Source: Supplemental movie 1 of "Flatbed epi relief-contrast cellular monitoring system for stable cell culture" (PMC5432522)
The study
The authors build a flat, automated imaging system that sits inside a CO2 incubator and lights cells obliquely from the objective side, using LED light reflected off the plate lid. They test whether it can follow living cells in ordinary culture plates over days.

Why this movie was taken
It tests the system on thick, multicellular samples. MIN6 cells (a mouse pancreatic β-cell line that also contains other pancreatic cell types) were seeded on a PDMS chip of 100 round-bottom microwells, coated with Pluronic F-127 so that cells do not attach, at 2.5 × 10^5 cells per chip. Two other pancreatic lines were filmed in the same way in separate movies. The image is label-free grey-scale relief contrast, with no fluorescent marker. The large circles are microwells, 500 µm in diameter and 600 µm centre to centre; the cells lie inside them. Single panel. The printed clock runs from 0 h (imaging began immediately after seeding) to 96 h; the frame interval is not stated for this movie. There is no scale bar.

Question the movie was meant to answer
How does the arrangement of MIN6 cells in the microwells change, if at all, over the days after seeding, and does it differ between wells?

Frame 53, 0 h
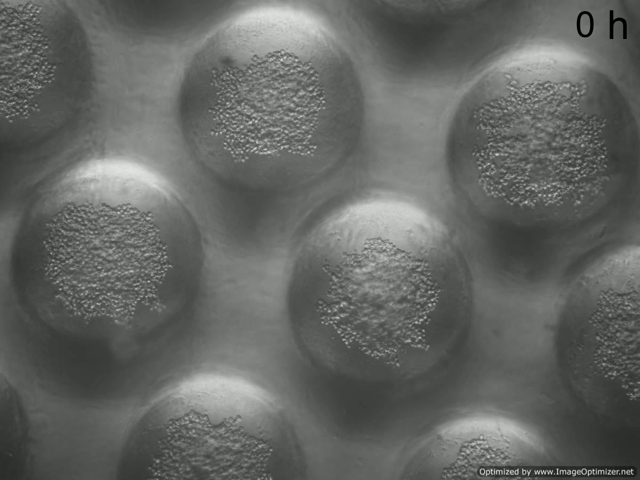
The MIN6 cells have just settled, and gravity rather than adhesion is what holds them together. Each round-bottomed well collects its share of the suspension, at most about 2,500 cells if they distributed evenly, and Pluronic F-127 denies them a surface to spread on. Their only lasting attachments can be to one another. In β-cells generally, E-cadherin and other adhesion molecules join neighbours, and cortical actomyosin tension then pulls loose aggregates into compact, islet-like bodies; that contact also supports coordinated insulin secretion. The movie asks whether this line organises itself that way over four days, and whether every well does so alike.

At 0 h the cells are still individuals: they are round and separately resolvable, especially at the margins, where the patches end in ragged, angular edges with no smooth common boundary. Each population lies as a loose bed roughly 300–360 µm across, well short of the 500 µm well width, as expected if cells slid toward the bottom. The centres probably hold several layers, though the curved floor also shifts them out of focus. Wells already differ: one bed is broader and broken by cell-free gaps, while others are more continuous. Those differences probably reflect uneven seeding and settling, and they give each well a different starting geometry.

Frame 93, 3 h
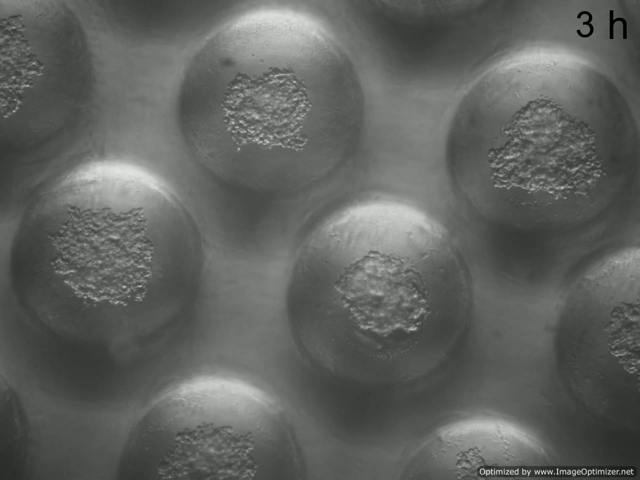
The MIN6 populations are pulling themselves together into cohesive aggregates, within hours of losing any alternative surface to hold. Each loose bed has drawn inward: the central one falls from about 340 to 240 µm across, roughly halving its footprint, while its cells merge into a lumpy mass with a more continuous edge. The cells are probably piling up and packing closer, since few are left behind beyond a faint scatter below this mass.

Further sliding down the bowl could contribute, but cells moving independently would not readily produce the straight and concave margins between projecting corners in the left well. Those suggest a linked sheet under tension, probably from new cadherin contacts and actomyosin contraction, neither of which is visible here.

The wells differ in pace. The central and upper populations shrink clearly within the first hour or so, whereas the left one lags and stays broader. The largest bed, at upper right, contracts unevenly into a dome-like outline, so initial geometry still shapes the aggregate.

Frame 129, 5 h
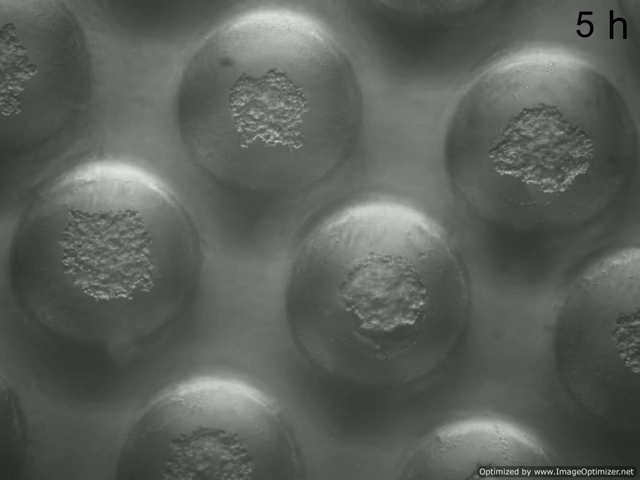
The MIN6 aggregates keep contracting as connected bodies, but more slowly than in the first three hours, and wells that started late are now catching up. The upper-right aggregate changes most: it narrows from about 320 to 285 µm as its broad lower corners draw in, turning a dome into a rough diamond and leaving only a few cells behind. The left one shrinks from about 280 to 250 µm. The central aggregate, already compact, loses little width but absorbs its side spur by 4 h and becomes rounder.

The upper and left aggregates keep concave edges between projecting corners while they shrink. A freely contracting cohesive mass should round up, so something probably holds those corners back, such as weak drag on the coated wall or locally sparse cell contacts; neither can be seen. Marginal cells remain individually bumpy, so cells are linked but not yet tightly compacted. Continued cadherin engagement and actomyosin tension would explain this slow phase.

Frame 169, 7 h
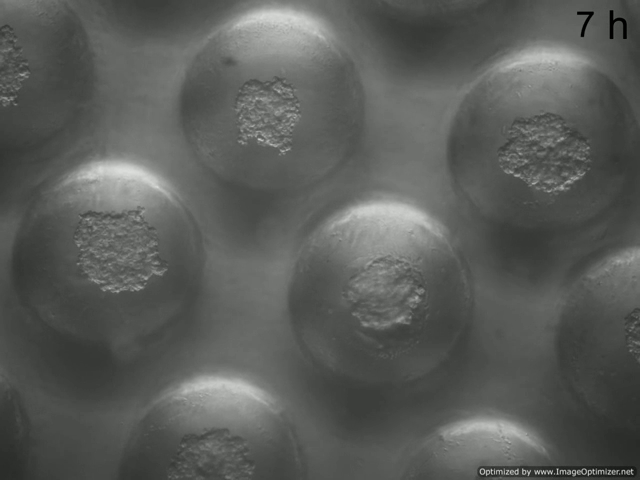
The MIN6 aggregates are still contracting as connected bodies, but they have begun to diverge in how tightly they are packed. The central one narrows only from about 240 to 220 µm, yet its surface becomes smoother and single cells are harder to pick out. This looks like early compaction, in which neighbours flatten against one another as their contacts widen, although partial defocus of a thicker mass could contribute. The upper aggregate narrows more, from about 215 to 180 µm, but stays bumpy.

Near 5.2 h the upper and left aggregates both tip the same way by roughly 15–20° within about ten minutes. Two separate bodies turning at once points to a shared disturbance, such as a jolt or swirl of medium, and shows that both sit loosely on the coated wall. Afterwards one side of the left aggregate keeps drawing inward while its opposite corner barely moves and becomes a small spur. Uneven tension, or drag at a few weak contacts, could produce this. The upper-right aggregate pulls in its pointed flank and changes from a diamond toward an oval, about 285 to 255 µm wide, so tension across linked cells can absorb a corner.

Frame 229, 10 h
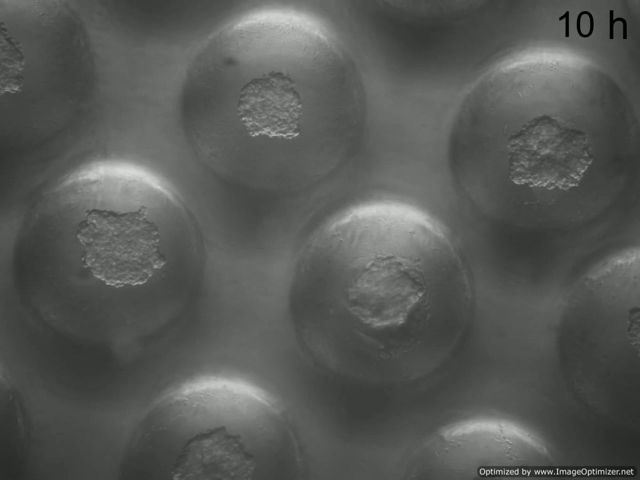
The MIN6 aggregates now change shape more than they shrink, and part of that change comes from whole bodies turning on a wall they barely grip. Near 8.7 h the upper and upper-right aggregates both swing in the same sense by roughly 20° within about ten minutes, while the left one hardly moves. A shared jolt or swirl of medium is the likeliest trigger; stored tension released in two wells at the same moment would be a coincidence.

At that step the notched edge of the upper aggregate levels and one of its two projecting legs merges into it; the other is drawn in more slowly, by about 10 h. The body shortens from about 210 to 185 µm while its width barely changes, as expected if cells rearrange under tension to enlarge their contacts.

In the upper-right aggregate the same swing carries the former flank corner to the lower side, and the body becomes a pentagon as edges between its corners sink inward. The left aggregate keeps its corners and spur while its body narrows slightly. The central one hardly shrinks, probably because its cells are already closely packed, whereas bumpy margins elsewhere suggest compaction remains incomplete.

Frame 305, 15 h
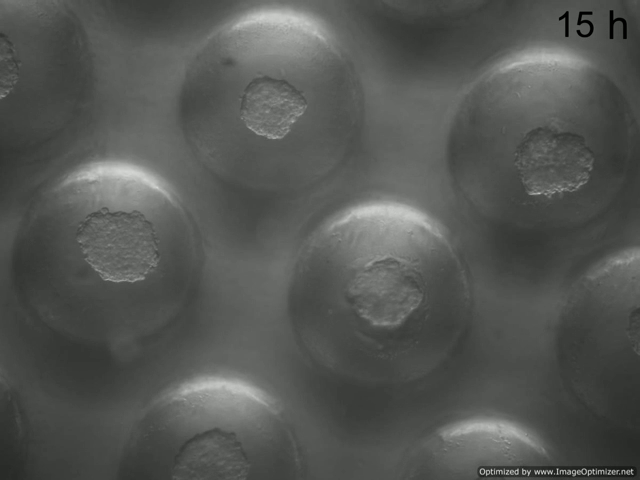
The MIN6 aggregates are now rounding up, as the corners that earlier resisted contraction are taken into the main bodies. The left aggregate loses its spur and side corner mainly between about 12 and 14 h, and the concave margin between its upper corners fills in. Its width falls only from about 240 to 225 µm, so its cells mostly rearrange rather than pack much closer. Cortical tension and the drive to maximise cell contacts probably flatten the edge; permanent anchorage now looks unlikely.

The upper aggregate stays near 180 µm wide but rocks on its seat: its flattened side tips about 20° one way by 11–12 h, then swings back through some 60° or more by 14 h, with both bordering corners and the surface texture moving together. This shows a cohesive body turning while only loosely held; local reshaping alone would not carry both corners and the interior the same way.

The wells still differ: the upper-right aggregate loses its pentagonal outline but keeps one lower corner, while the central one scarcely changes. Margins are smoother overall yet still bumpy on the left and upper right, so compaction there remains incomplete.

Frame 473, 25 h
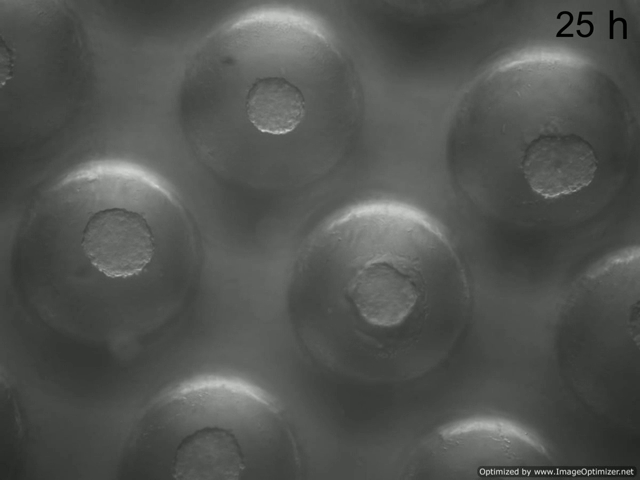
The MIN6 aggregates are turning into compact, near-spherical bodies, with tension now acting around the whole surface instead of between corners. The upper one is almost circular by about 20 h and narrows from roughly 180 to 158 µm. The left follows by about 23 h, shrinking from 225 to 195 µm, and its margin becomes finely scalloped. Footprints fall by about a fifth, probably through wider cell contacts and thickening in the unseen depth, though some cell loss could contribute.

In the upper-right aggregate, the upper notch and lower corner turn in the same sense by roughly 30° between about 15 and 20 h, so the body swivels as a unit while barely held. Between 22 and 22.5 h it tips back the other way in two quick steps, while its neighbours stay put. Such a local reversal suggests a body settling or slipping on its seat rather than a jolt to the whole chip. The notch flattens by 23 h, leaving a broad body with a flattened upper edge and one remaining lower corner.

The central aggregate also loses about a fifth of its footprint yet stays angular, so my earlier suggestion that close packing had stopped its contraction was premature.

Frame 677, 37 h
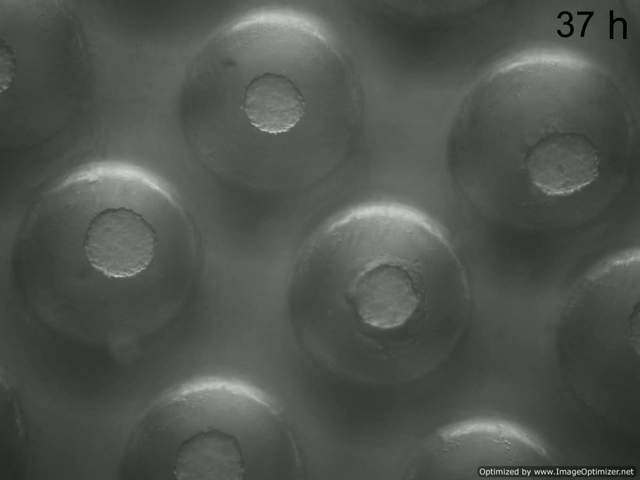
The MIN6 aggregates have largely finished contracting and now hold their size while their surfaces even out. The left one stays near 190–195 µm wide. The upper one stops shrinking and may even widen slightly, from about 158 to 165 µm, though that is close to measurement error. Cell packing probably now balances surface tension, with slow proliferation offsetting any further compaction; no divisions can be resolved.

Rounding continues where corners remained. The upper-right aggregate keeps its lower corner until about 29 h, then absorbs it by about 31 h as its flattened upper edge bows outward. It remains an oval, about 200 by 170 µm, so local cell rearrangement can erase a corner without quickly making the whole body circular.

The central aggregate loses its angular flank and becomes nearly circular, narrowing from about 188 to 172 µm. Its surface texture and flattened flank also turn together by perhaps 25–50°, mostly before about 32 h, so this body too is free to swivel; part of the apparent rounding could be a corner turning out of profile. Wells therefore converge in shape but still differ in size, probably reflecting how many cells each received.

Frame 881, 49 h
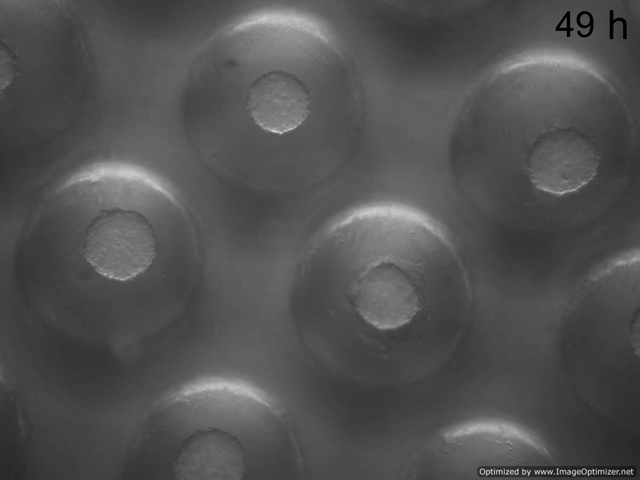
The MIN6 aggregates have passed from contraction to maintenance, perhaps with slow growth. None shrinks further: the upper one widens from about 165 to 172 µm, the left one from about 190–195 to 197 µm, and the central one from about 172 to 177 µm. Each change is near measurement error, but all three go the same way, which strengthens the hint of widening at 37 h. If these bodies are roughly spherical, a few per cent in width means perhaps 5–10% more volume. MIN6 spheroids in another static culture grew only about 7% a day in volume (PMC9731603), so proliferation could supply part of this, with slight sagging or cell swelling making up the rest; no divisions can be resolved.

The upper-right aggregate keeps its roughly 200 µm width while its short axis lengthens from about 173 to 182 µm, so surface tension is probably still rounding it by gradual cell rearrangement. Margins stay finely scalloped, so surface cells still bulge individually. Wells now share a near-circular outline, and size is their main remaining difference.

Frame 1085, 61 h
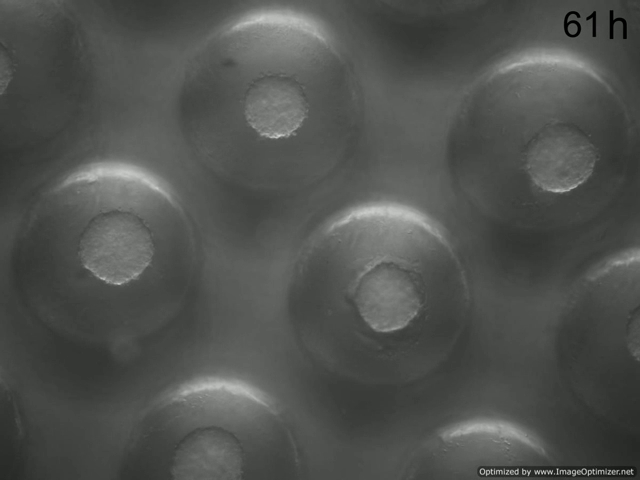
The MIN6 aggregates keep widening slowly as cohesive bodies, without losing their rounded form. The left one widens from about 197 to 206 µm and the central one from about 177 to 184 µm, extending the trend since 37 h. For near-spherical bodies this would be roughly 10% more volume in 12 h. MIN6 spheroids in another static culture gained only about 7% a day (PMC9731603), so growth by division probably explains only part of it; loosening, flattening or cell swelling may add the rest, and no divisions can be resolved. The upper aggregate stays near 172 µm wide, so any change is uneven between wells.

The upper-right aggregate changes shape most: its short axis lengthens from about 182 to 194 µm while its long axis stays near 200 µm, making it almost circular. Continued cell rearrangement under surface tension would explain this.

Near 60 h the edge of the upper aggregate begins to change character. Small round bodies now stand out from a margin that was smooth at 55 h, so some surface cells are probably bulging further, loosening or being shed. No aggregate breaks up or spreads, so cell–cell adhesion still prevails over attachment to the coated wall.

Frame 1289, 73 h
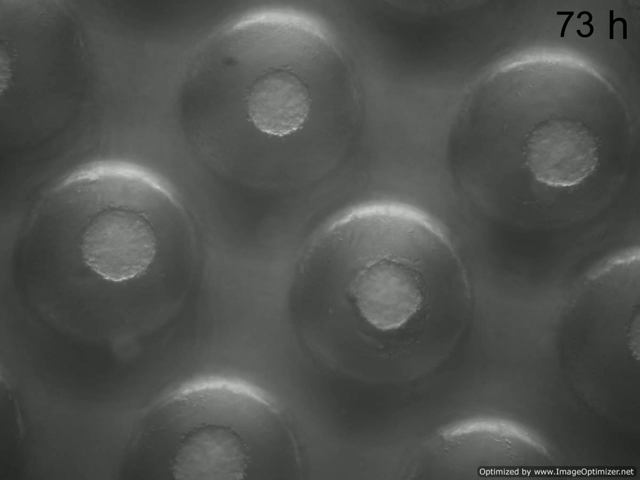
The MIN6 aggregates are now mostly holding a steady size and shape, so the earlier widening has slowed or stalled in most wells. The left one stays near 206 µm wide, the central one near 185 µm and the upper-right one near 200 µm. Only the upper aggregate may still gain a little, from about 172 to 176 µm, which is within measurement error. Division may have slowed, or cell loss may offset it. β-cells consume much oxygen, so the core of a 200 µm body could be limited by diffusion, but neither the core nor cell death can be seen.

Steady size does not mean the bodies are still. The surface texture of the upper aggregate turns by about 40°, that of the upper-right one by about 35° in the opposite sense, and that of the left one hardly at all. Inner and outer parts turn together, so each behaves as one cohesive body on a weakly gripping wall. The opposite senses argue against a common swirl; local slipping, uneven growth or collective movement of surface cells are possible. The upper-right aggregate also shifts some 15 µm within its well while staying intact, against only a few micrometres for its neighbours. The central aggregate remains faintly angular at its lower margin.

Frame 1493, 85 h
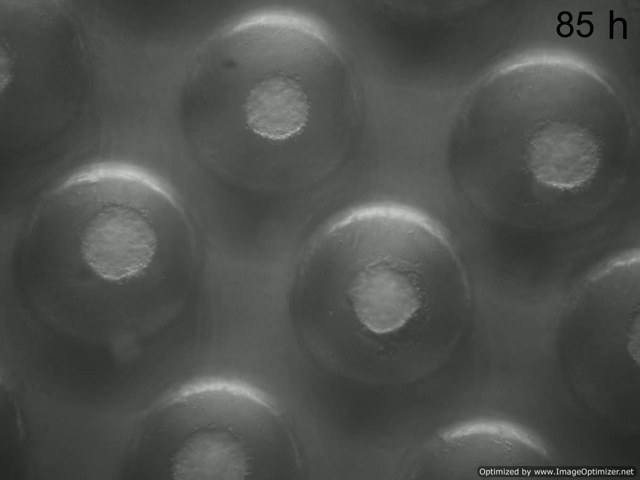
The MIN6 aggregates are mostly maintaining themselves, with no net growth I can measure. The left, upper and upper-right ones keep their widths to within a few per cent, which extends the plateau seen at 73 h. Any cell division is therefore small or matched by cell loss or tighter packing.

The central aggregate departs from this steady state. It stays about 185 µm wide, but its lower margin sharpens from faintly angular to a blunt point, with flattened flanks by about 83 h. My 49 h view that wells differ mainly in size was therefore too simple, because a rounded outline can be lost again. Uneven growth, local cell loss or a stiffened, less fluid cell mass could explain this; a slight turn could also bring an existing corner into profile.

Small granular bodies now fringe the margins of every aggregate, more of them than at 61 h. They are probably bulging, loosely attached or shed surface cells, some perhaps dying, but without a viability marker this remains a guess. The granular crescent along the upper flank of the central aggregate is partly something else: it has lain on the wall since the first hours, where the contracting bed drew back, so it is probably material or cells left behind. Fresh shedding may be adding to it.

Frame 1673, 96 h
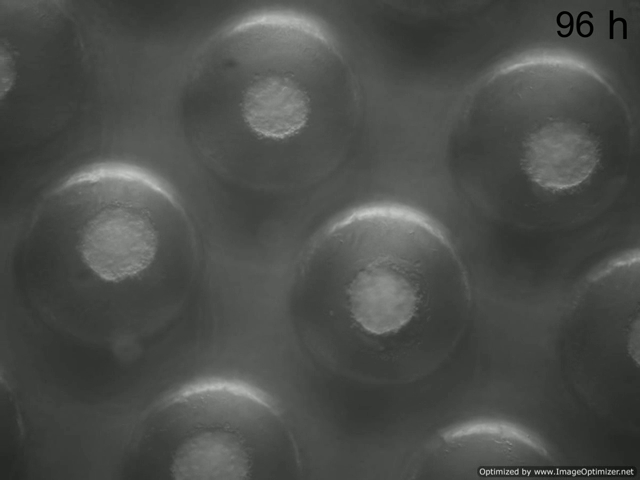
The central MIN6 aggregate looks round again, but largely because it has moved. Between about 84 and 88 h its surface texture turns by roughly 15–20° and the body slides about 10–15 µm, carrying the blunt point out of profile and baring more of the granular crescent on the wall. The remaining flattened flank then bows outward by about 91 h, leaving a nearly circular outline at little changed width. The shape at 85 h was therefore probably a corner turned into view as much as a true distortion, and it says little about how fluid the cell mass is. Surface tension and cell rearrangement may still smooth what remains.

The left, upper and upper-right aggregates widen by no more than about 5%, near measurement error, so slow growth, loosening or flattening cannot be separated. Small round bodies now stud most of each margin, so surface cells are still bulging, loosening or being shed faster than they are cleared.

Over four days, loose beds became single cohesive bodies in every well followed. Wells differed in pace, route and final size, roughly 180–215 µm, but converged on near-circular outlines, as expected when cell–cell adhesion dominates and wall attachment is weak.

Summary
MIN6 cells that cannot attach to their well bind one another, and the loose population becomes a cohesive, tissue-like body. At 0 h gravity gathers them into beds of resolvable round cells, roughly 310–370 µm across. By 3 h some beds have shrunk sharply, and by 7 h all four fully visible wells hold connected masses. Straight or concave margins between corners suggest tension across linked cells, probably from cadherin contacts and actomyosin, neither of which is labelled. The bodies grip the wall weakly: from about 5 h they swing and swivel as units while they reshape. From about 10 to 31 h corners are absorbed, sometimes within an hour or two, and outlines round up as contraction ends. Smoother margins by 25 h suggest compaction. From 37 h the bodies persist without splitting or spreading and widen slowly and unevenly, ending at about 180–215 µm at 96 h, while small bodies begin to stud their margins from about 60 h. Proliferation could explain part of the widening, but swelling, loosening or flattening could too. The central body looked pointed near 85 h, then round again, largely because it turned and slid.

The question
The arrangement changes profoundly: scattered cells become one near-circular aggregate per well, and most of the change occurs in the first day. The 0, 7 and 25 h frames show this clearly; 61 and 96 h show the aggregates persisting. Wells differ in pace, route and final size. At 7 h the central mass is already fairly compact while the left and upper ones keep corners, yet by 61 h all four outlines are nearly round. In the companion movies of the same study, MIN6-m9 and PANC-1 populations in similar wells are still ragged, angular or elongated at 96 h, so well shape and gravity alone do not make a sphere; cohesion and compaction by these MIN6 cells are needed. The movie therefore answers clearly for outer form, but only partly for arrangement overall. Internal layering, sorting of cell types, viability and true thickness cannot be seen, and four complete wells cannot establish chip-wide variation.

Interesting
1. Whole aggregates turn. Near 5.2 h (upper and left) and 8.7 h (upper and upper-right), two wells swing in the same sense within about ten minutes, which suggests a shared jolt or swirl. Later turns are local: the upper and upper-right bodies rotate by about 40° and 35° in opposite senses between 62 and 74 h. Confidence is high that they turn, low about the drive. Test by logging chip movement, varying Pluronic coating, inhibiting myosin II with blebbistatin, and tracking sparsely labelled cells.

2. Aggregates widen after their minimum: the upper one grows from about 158 µm at 25 h to about 180 µm at 96 h, roughly half again in volume if spherical. That is about twice the 7% a day reported for MIN6 spheroids in another static culture (PMC9731603), so division alone may not suffice. Confidence in net growth is moderate to low because depth is unseen. Test with three-dimensional imaging, EdU incorporation and DNA content per aggregate.

3. Small bodies stud the margins from about 60 h, first clearly on the upper aggregate, and by 96 h on all four. Surface cells may be loosening, dividing or dying; granules fixed to the well wall stay visible throughout, so a gross loss of focus is unlikely, though a small drift is possible. Confidence is moderate for the change and low for its cause. Test with live/dead and caspase stains, E-cadherin imaging and focus stacks, comparing small with large aggregates to probe oxygen limitation.

